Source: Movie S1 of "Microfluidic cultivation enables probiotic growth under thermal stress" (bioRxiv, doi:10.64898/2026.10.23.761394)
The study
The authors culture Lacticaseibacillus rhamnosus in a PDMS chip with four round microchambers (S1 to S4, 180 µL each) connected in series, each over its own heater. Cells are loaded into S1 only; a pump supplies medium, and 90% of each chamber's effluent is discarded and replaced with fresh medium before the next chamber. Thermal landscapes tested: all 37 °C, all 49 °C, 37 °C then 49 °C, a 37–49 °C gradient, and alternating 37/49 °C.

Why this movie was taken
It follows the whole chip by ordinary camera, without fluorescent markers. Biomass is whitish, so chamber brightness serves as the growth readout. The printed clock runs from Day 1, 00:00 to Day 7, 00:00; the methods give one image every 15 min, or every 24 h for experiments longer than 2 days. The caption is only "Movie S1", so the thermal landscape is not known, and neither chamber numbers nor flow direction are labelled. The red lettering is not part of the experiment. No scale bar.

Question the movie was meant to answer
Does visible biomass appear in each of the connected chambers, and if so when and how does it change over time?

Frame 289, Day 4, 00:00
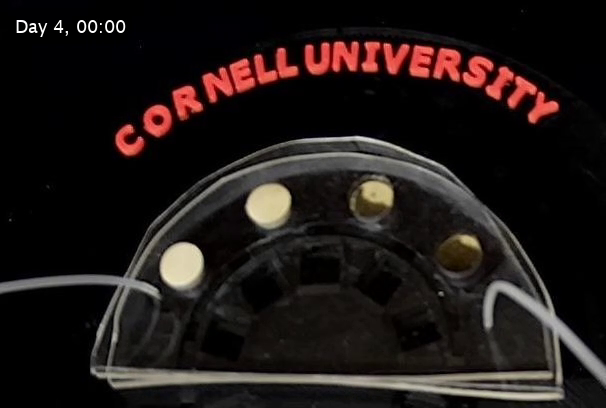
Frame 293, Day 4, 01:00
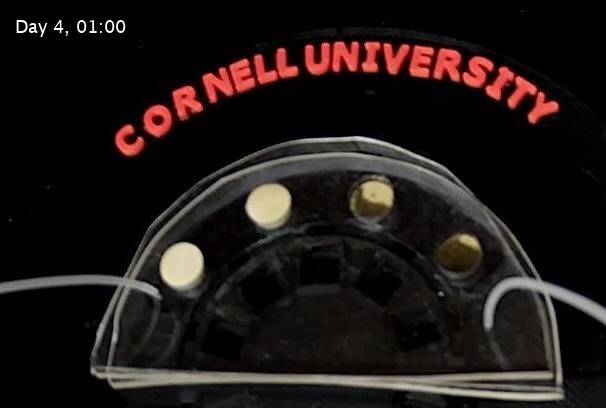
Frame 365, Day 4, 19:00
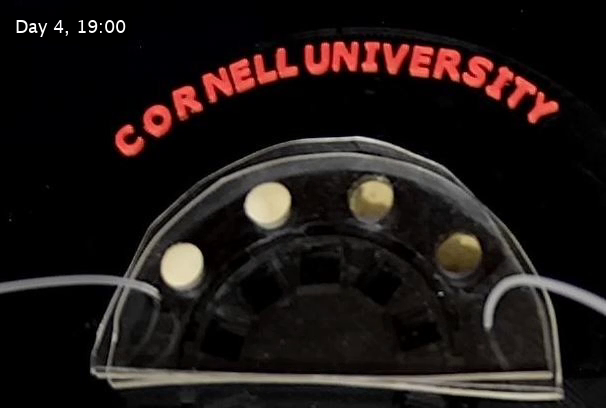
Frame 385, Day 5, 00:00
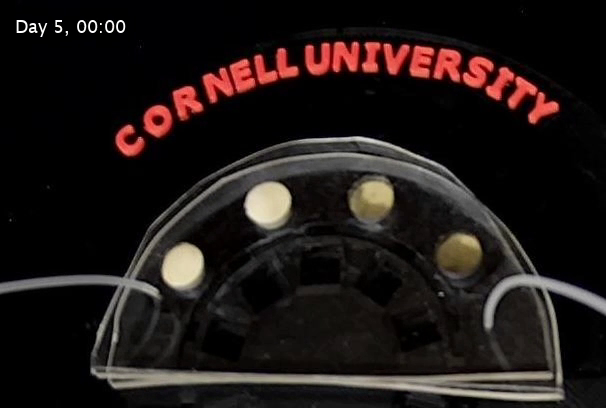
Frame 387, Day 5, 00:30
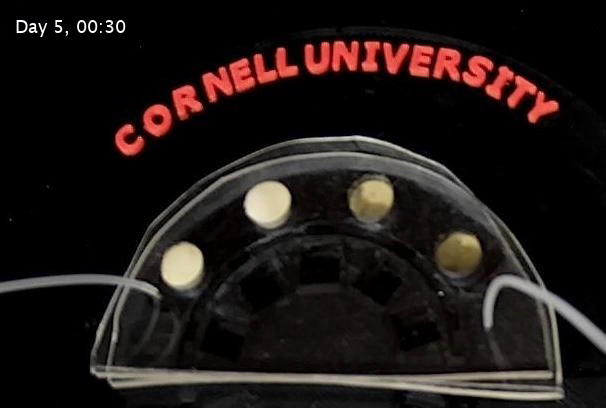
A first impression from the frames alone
A paling front crosses the already full second chamber over more than a day. Seen: the second chamber is covered by Day 3, so its biomass should look static. From about Day 4, 00:00 to 10:15 (frames 289 to 330), a paler zone appears at the edge facing the first chamber. A fairly straight boundary divides paler from older biomass at Day 4, 14:15 to 19:00. It lies past the middle by Day 5, 10:45 (frame 428) and is gone by Day 5, 15:00 (frame 445), leaving uniformly paler biomass. The notes record only that the chamber became paler, not a directional front. Inference: the likely flow runs from the first chamber, so this could be a second, denser layer advancing from the inlet, a front of altered pH or nutrients changing how cells pack or pigment, or a successor population (faster or stickier variants) replacing the first. A wave of replacement or compaction inside dense biomass is not predicted by the background.

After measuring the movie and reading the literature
Full bacterial chamber whitens from its inlet side
In one of four chambers on one chip, an already covered mass of probiotic bacteria slowly whitened from its inlet side to about the middle, possibly because it was thickening there first, and a sudden change that ran down the chip then ended the pattern.

The cause of this pattern is untested: no measurement of height, density, pH, viability or genotype exists on either side of the boundary. What follows is one event, in one of four chambers, in one movie.

The second chamber (S2) was covered by Day 3. A whiter zone then spread from the side facing the first chamber. It is real. A boundary of 24-33 blue levels, against noise of about one, moves away from S1 between frames 308 and 435. From the inlet rim to just past the middle, onset is ordered over about 3.5 mm and 46 h (17 patches, rho 0.98). Drift, lettering and tube are stable, and S1 shows no such boundary at the time.

It is not a wave across the chamber. In the outlet part the order reverses (13 patches, rho -0.61), and scored against each pixel's own later level the order is weak (R2 0.08-0.18). The whole chamber also lightens together at frames 330-365. The contrast ends abruptly on Day 5 at about 12:45: the outlet half of S2 jumps, S3 jumps one frame later, and S4 rises over the next hour or so. That order suggests a flow disturbance or biomass release; its cause is not seen.

Thickening of the biomass, first near the inlet, is my preferred reading at about 55%. S2 is fed from that side, medium passes near the chamber top, and visible area grew 10% during the paling. Up to frame 418 the middle of S2 follows the same red-blue path that S1 took while filling. Evidence against is substantial. Once the front has passed, S2 is 9-13 blue levels paler than S1 at equal red; the outlet zones start off S1's path; and S2's change is more blue-only than S1's. A chemical or packing change (about 25%) or overlay by biomass pushed from S1 (about 15%) could do this. Nothing supports a successor population specifically.

The paper already describes vertical growth and upstream biomass pressure. Its Fig. S10 caption covers S2 for 144 h, but I could not display the figure. Growth favoured at the feed side is known in other systems. What is left as new is small: the direction and boundary of late whitening in one chamber. A practical point stands on the pixels: large steps in mean brightness within one or two frames, seen in S2 and S3, should not be read as growth.

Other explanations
1. Chemical or optical colour change (pH, refreshed medium, packing), about 25%. For: blue-selective; S2 leaves S1's colour path after the front. Against: at 144 uL/h through 180 uL a solute front should clear within hours unless flow bypasses the dense mass; the middle follows S1's filling colours until frame 418.
2. Biomass carried or pushed from S1 overlays or compacts the old mass (supplement phase iv), about 15%. For: starts at the inlet; boundary at frame 344 lies near the old biomass edge of frames 110-150; later chip-wide step. Against: slow blending; outlet side also pales.
3. Successor population, about 3%: no specific evidence, not tested.
4. Lighting, drift or compression artefact, under 2% for the boundary itself. The steps at 383-389 and 436-443 are handling- or flow-like and are not front motion; their cause is untested.

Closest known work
Nearest: the source preprint 10.64898/2026.10.23.761394 (opened): same chambers, vertical growth after floor coverage, upstream biomass pressure. Left as new: only the inlet-side order and boundary of the later whitening in one chamber.
PMC13059767 (passages opened): P. aeruginosa in nutrient-limited flow, larger microcolonies at the channel start. Same: growth favoured at the feed. Differs: species, early microcolonies, limiting medium.
PMC8352988 (passages opened): simulated biofilm growth toward a nutrient source, about 0.024 mm/h. Differs: model, no whitening.
PMC12919227 (passages opened): theory of nutrient-limited fronts in dense non-motile cells. Differs: expanding edge.
PMC6597062 (passages opened): clogging redirects flow; relevant to the abrupt event only.
Eight searches listed no L. rhamnosus match; other hits seen as titles and openings only.

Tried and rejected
Fixed reflection, drift, global colour shift (rejected). Steady full crossing (rejected: reversed order beyond u=3, abrupt finish). Same sharp front in the other chambers (not found). Simple convergence on S1's final colour, claimed in my first draft (not upheld: S2 overshoots by 9-13 blue levels). Duplicated frames: none. My first crop cut off the top of S2; the measurements use corrected crops. Fits before frame 296 or after 435 (low R2 or at bounds) were not used.

